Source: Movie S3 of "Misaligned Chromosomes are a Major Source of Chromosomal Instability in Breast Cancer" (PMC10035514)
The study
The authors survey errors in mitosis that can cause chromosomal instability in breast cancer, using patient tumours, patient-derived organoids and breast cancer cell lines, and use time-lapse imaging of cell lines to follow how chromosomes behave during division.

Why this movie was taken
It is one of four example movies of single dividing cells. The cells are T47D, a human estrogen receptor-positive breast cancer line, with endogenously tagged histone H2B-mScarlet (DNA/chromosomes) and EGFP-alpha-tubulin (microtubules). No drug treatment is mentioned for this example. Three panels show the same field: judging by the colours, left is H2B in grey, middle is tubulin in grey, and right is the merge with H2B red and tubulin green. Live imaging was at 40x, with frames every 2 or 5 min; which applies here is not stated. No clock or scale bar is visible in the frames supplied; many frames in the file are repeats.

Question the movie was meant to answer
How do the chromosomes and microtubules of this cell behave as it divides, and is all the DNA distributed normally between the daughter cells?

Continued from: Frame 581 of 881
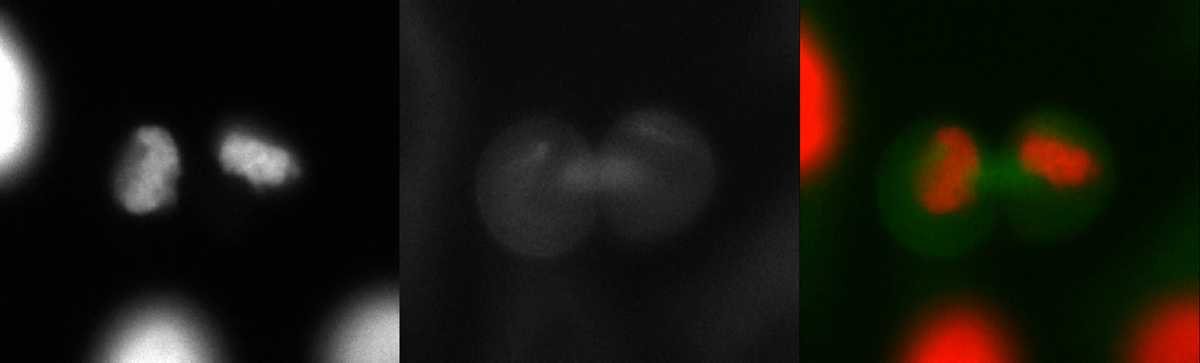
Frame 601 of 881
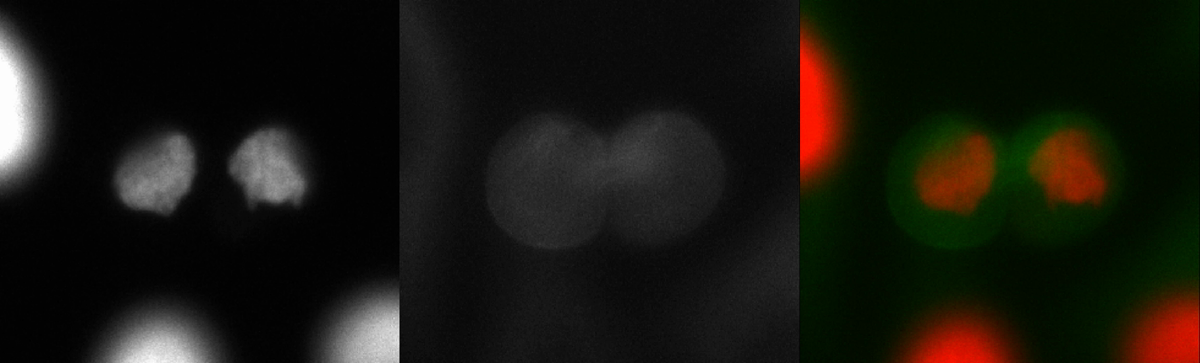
The second daughter has now caught up with its sister, its chromatin opening from a compact bar into a broad, irregular nucleus within apparently one imaging step. H2B-mScarlet is dimmer and spread over a larger area in both daughters, and the two nuclei look similar in size. Continued decondensation and nuclear import through resealed envelopes probably drive this, although the second nucleus may also have turned its broad face toward us. The first nucleus has largely lost its hollow.

The outlines are not yet smooth. The second nucleus carries two short, attached chromatin projections, and the first has a small bump on the side toward its sister. These could be chromosome arms not yet drawn in or early nuclear blebs. The returning bump means my earlier confidence that this stray DNA had merged was too strong. Beside the second nucleus the dim H2B haze persists, close to one of its projections; no sharp detached body is visible, but unincorporated DNA may lie above or below this plane.

EGFP-tubulin has lost its distinct polar streaks and the bridge is only a faint haze, suggesting spindle remnants are disassembling or out of focus; abscission remains unproven.

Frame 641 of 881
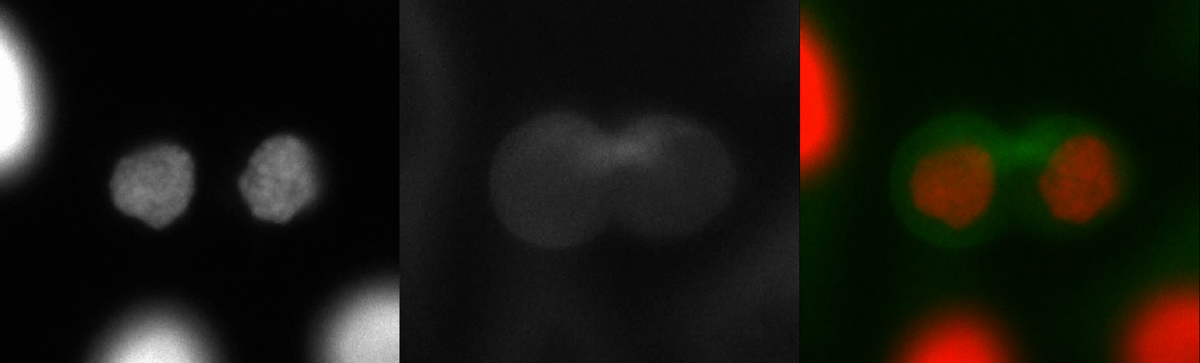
The daughters are rebuilding rounded early-G1-like nuclei, and most of the loose chromatin has been drawn into them. Over apparently two imaging steps, the second nucleus lost its two projections and rounded up first, then the first nucleus filled out. This favours trailing chromosome arms enclosed with the main mass over lasting blebs, although rotation could hide some. H2B-mScarlet is now more evenly mottled as chromatin decondenses, probably with import and envelope growth smoothing the outlines. The nuclei remain similar in size, but that cannot exclude a difference of one chromosome.

Each nucleus keeps a small blunt corner. The H2B haze beside the second nucleus has become fainter and now lies tighter against its sister-facing edge, but it has not gone. Fading without disappearance fits a body drifting further from focus or being partly hidden by the nucleus, so a micronucleus is still not ruled out.

EGFP-tubulin has strengthened again where the daughters meet, toward one side of the contact. Midbody microtubules returning to focus, or new interphase arrays growing near it, could explain this. It supports my caution that the earlier fading was not abscission.

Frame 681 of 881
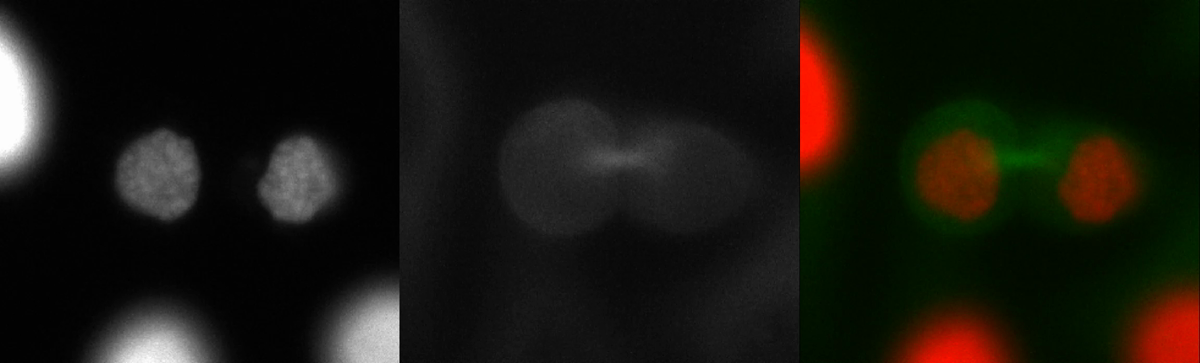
The daughters are drawing apart while still joined by microtubules, so the bridge is maturing and abscission has not visibly happened. Over apparently two imaging steps, the EGFP-tubulin between them sharpened from a diffuse patch into a thin, taut line running through the middle of the contact, fanning out slightly into each cell. This favours the earlier reading of a midbody bridge returning to focus, probably aligned and stretched as the daughters move. One daughter is tapering away from its sister, with its nucleus moving outward, perhaps as it readheres and begins to spread; the other stays round.

Both nuclei remain compact, mottled and similar in size, with small blunt corners but no obvious bleb.

The dim H2B-mScarlet haze persists on the sister-facing side of the tapering daughter's nucleus, and a small blurred spot has now emerged within its edge. This could be a micronucleus or fragment coming toward focus, possibly the stray anaphase DNA that headed for this daughter. That makes complete reincorporation less likely, but the spot is still too dim to confirm.

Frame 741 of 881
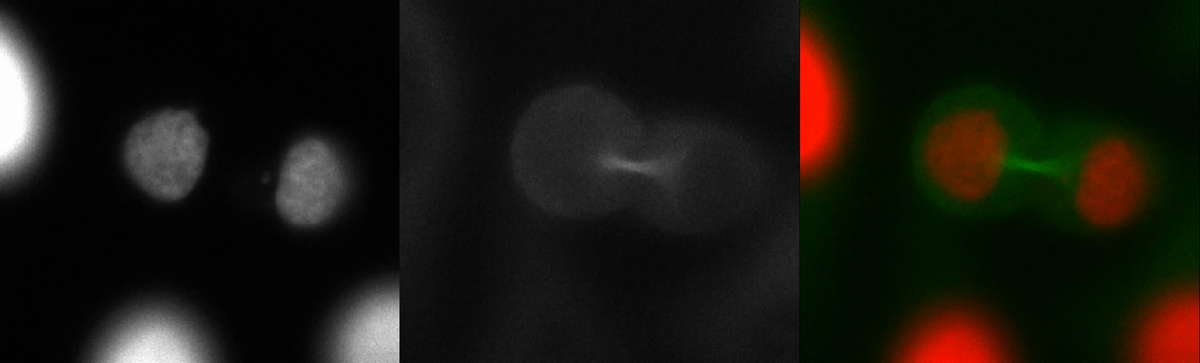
One daughter now appears to hold a micronucleus. The blurred H2B-mScarlet spot beside the tapering daughter's nucleus has sharpened over three steps into a small, discrete body on the side facing the bridge, and it nearly keeps its place relative to that nucleus as the nucleus moves. It was probably out of focus before. The wider dim haze remains around and beyond it, so more DNA out of focus, or cytoplasmic H2B, may lie there too. The stray anaphase DNA is the likeliest source: the body carries roughly 0.4% of a nucleus's H2B signal, about what the focus heading for this daughter carried, although it was not tracked as a discrete body throughout. That is less than an average whole chromosome should contribute, which leans toward a fragment, but a small or defocused chromatid would also fit. Without an envelope marker, enclosure is inferred, and a thin link to the nucleus could be missed.

The daughters remain joined. Over apparently three imaging steps, the EGFP-tubulin bridge thinned at its waist and swung as the tapering daughter moved, fanning into that cell. Pulling between the daughters and midbody maturation probably explain this; abscission is still not visible. Both main nuclei are smoother, consistent with early G1.

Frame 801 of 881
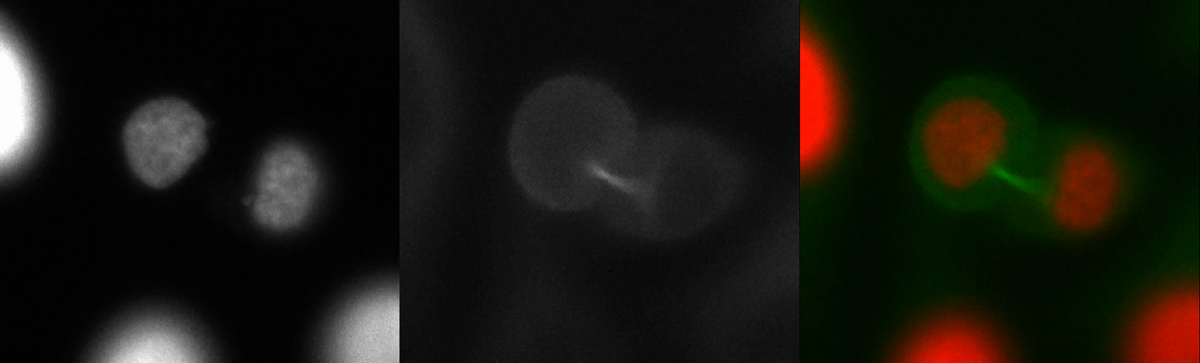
The small H2B-mScarlet body persists through about three more imaging steps, travelling with the moving daughter, so a micronucleus is now the best reading. It stays distinct but ends almost touching a shallow hollow in the main nucleus. Nuclear turning or cytoplasmic crowding could bring them together; contact in one plane does not show fusion, and a thin chromatin link is still possible. A second, fainter body appeared beside it midway, then lost contrast, probably through focus. Two pieces would fit the two anaphase foci, but those seemed to part toward opposite daughters, so their origin is uncertain. The sister nucleus keeps a small blunt projection, perhaps a bleb.

The daughters remain joined: the EGFP-tubulin bridge stays continuous and swings as one daughter moves back toward its sister. The earlier drawing apart was therefore not lasting separation. Cortical contractility or bridge tension may cause this movement. Abscission is still not visible.

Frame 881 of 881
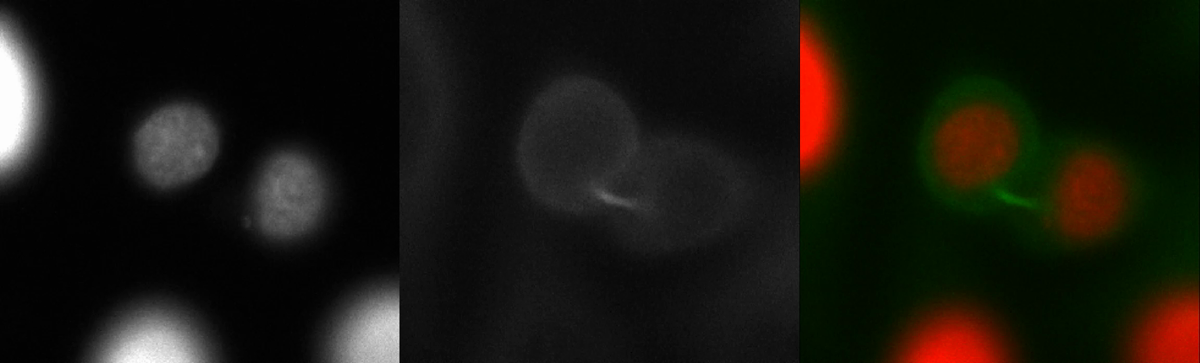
The division ends with one daughter very probably carrying a micronucleus beside its main nucleus. Over apparently four imaging steps, the small H2B-mScarlet body stayed on the nucleus's bridge-facing side, and a dark gap opened between them. That argues against fusion, or the body being a nuclear bleb, though a thin chromatin link could be missed. It now looks faintly ring-like, as decondensing chromatin inside its own envelope might, but it is near the resolution limit. The sister's blunt projection is no longer distinct, which weakens my bleb suggestion.

Both main nuclei are rounder and smoother, consistent with early G1. The EGFP-tubulin bridge is shorter and less fanned but still present, so abscission is not shown.

So DNA was not distributed cleanly: despite a bipolar spindle and a formed plate, anaphase left stray chromatin that probably became this micronucleus. Whether it is a fragment or a chromatid, and whether gene dosage changed, remains unknown.

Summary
This T47D cell divides by using a microtubule spindle to sort its condensed chromosomes. At 20 movie frames per imaging step, the movie spans 44 steps (roughly 90 or 220 min). The nuclear envelope failed by frame 41. Chromosomes then formed a crescent and a partial ring around a microtubule array, which was clearly bipolar by frames 121–141. They had gathered into a single plate by about frame 201 and held it, while the spindle rocked and turned, probably pulled by cortical dynein. Sisters had separated by frame 441, about 20 steps after breakdown (roughly 40 or 100 min), presumably after checkpoint satisfaction and cohesin cleavage. Chromosome-to-pole movement dominated first, followed by modest spindle elongation and furrowing (frames 461–501). Small H2B-positive material stayed in the midzone as the main masses parted, became two similar foci by frame 501, and these moved toward opposite daughters by frame 521. Chromatin decondensed from about frame 541, and rounded nuclei had re-formed by frame 641. A dim H2B haze stayed beside one nucleus throughout; a small body emerged within its edge from frame 681, was distinct by frame 741 and remained at frame 881, with the daughters still joined by a microtubule bridge.

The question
The movie answers this partly. The spindle became bipolar, most chromosomes aligned, and two similar-sized main masses segregated (frames 141, 201–261, 441–481). DNA distribution was nevertheless not fully normal. Stray chromatin lay between the separating masses at frames 461–521, and one daughter very probably ended with a micronucleus (frames 741–881). The lagging DNA is its likeliest source: one focus headed for that daughter, haze remained on that side of its nucleus, and the final body has about the same share of nuclear H2B signal as that focus (roughly 0.4%). The link is still inferred, because no discrete body was visible around frames 541–661 and the haze could partly be cytoplasmic H2B. The movie cannot firmly distinguish a chromatid from an acentric fragment or a broken thin bridge, confirm a nuclear envelope, or show whether either daughter gained or lost genes.

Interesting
First, one midzone body with a dimmer speck beside it (frame 481) was followed by two near-equal foci, each with a little under half its signal (frame 501), which then moved apart (frame 521). Late-separating sisters, paired acentric fragments or a breaking bridge could explain this. Their small signal leans toward fragments, but defocus could lower it. Confidence that two foci existed is high; their identity is uncertain. Centromere and telomere labelling with fast three-dimensional imaging, or correlative FISH, would discriminate.

Second, chromatin near one pole appeared to congress late (frames 121 to about 201). In other cancer cell lines, late-aligning chromosomes lag more often in anaphase (PMC6359495), so these could be related to the later stray DNA, but here the link is speculative. Tracking tagged centromeres from prometaphase through anaphase, with Mad1 to report unattached kinetochores, would test it.

Third, the micronucleus lies on the bridge-facing side of its nucleus, and the bridge persists to the end. Midzone microtubules may have held the DNA there, and in other cells chromatin trapped in the intercellular bridge delays abscission (PMC4855533). The position is clear; a delay is not shown, and no chromatin was seen spanning the late bridge. Longer imaging with lamin B1 or BAF and ESCRT-III markers, comparing divisions with and without stray DNA, would test both ideas.

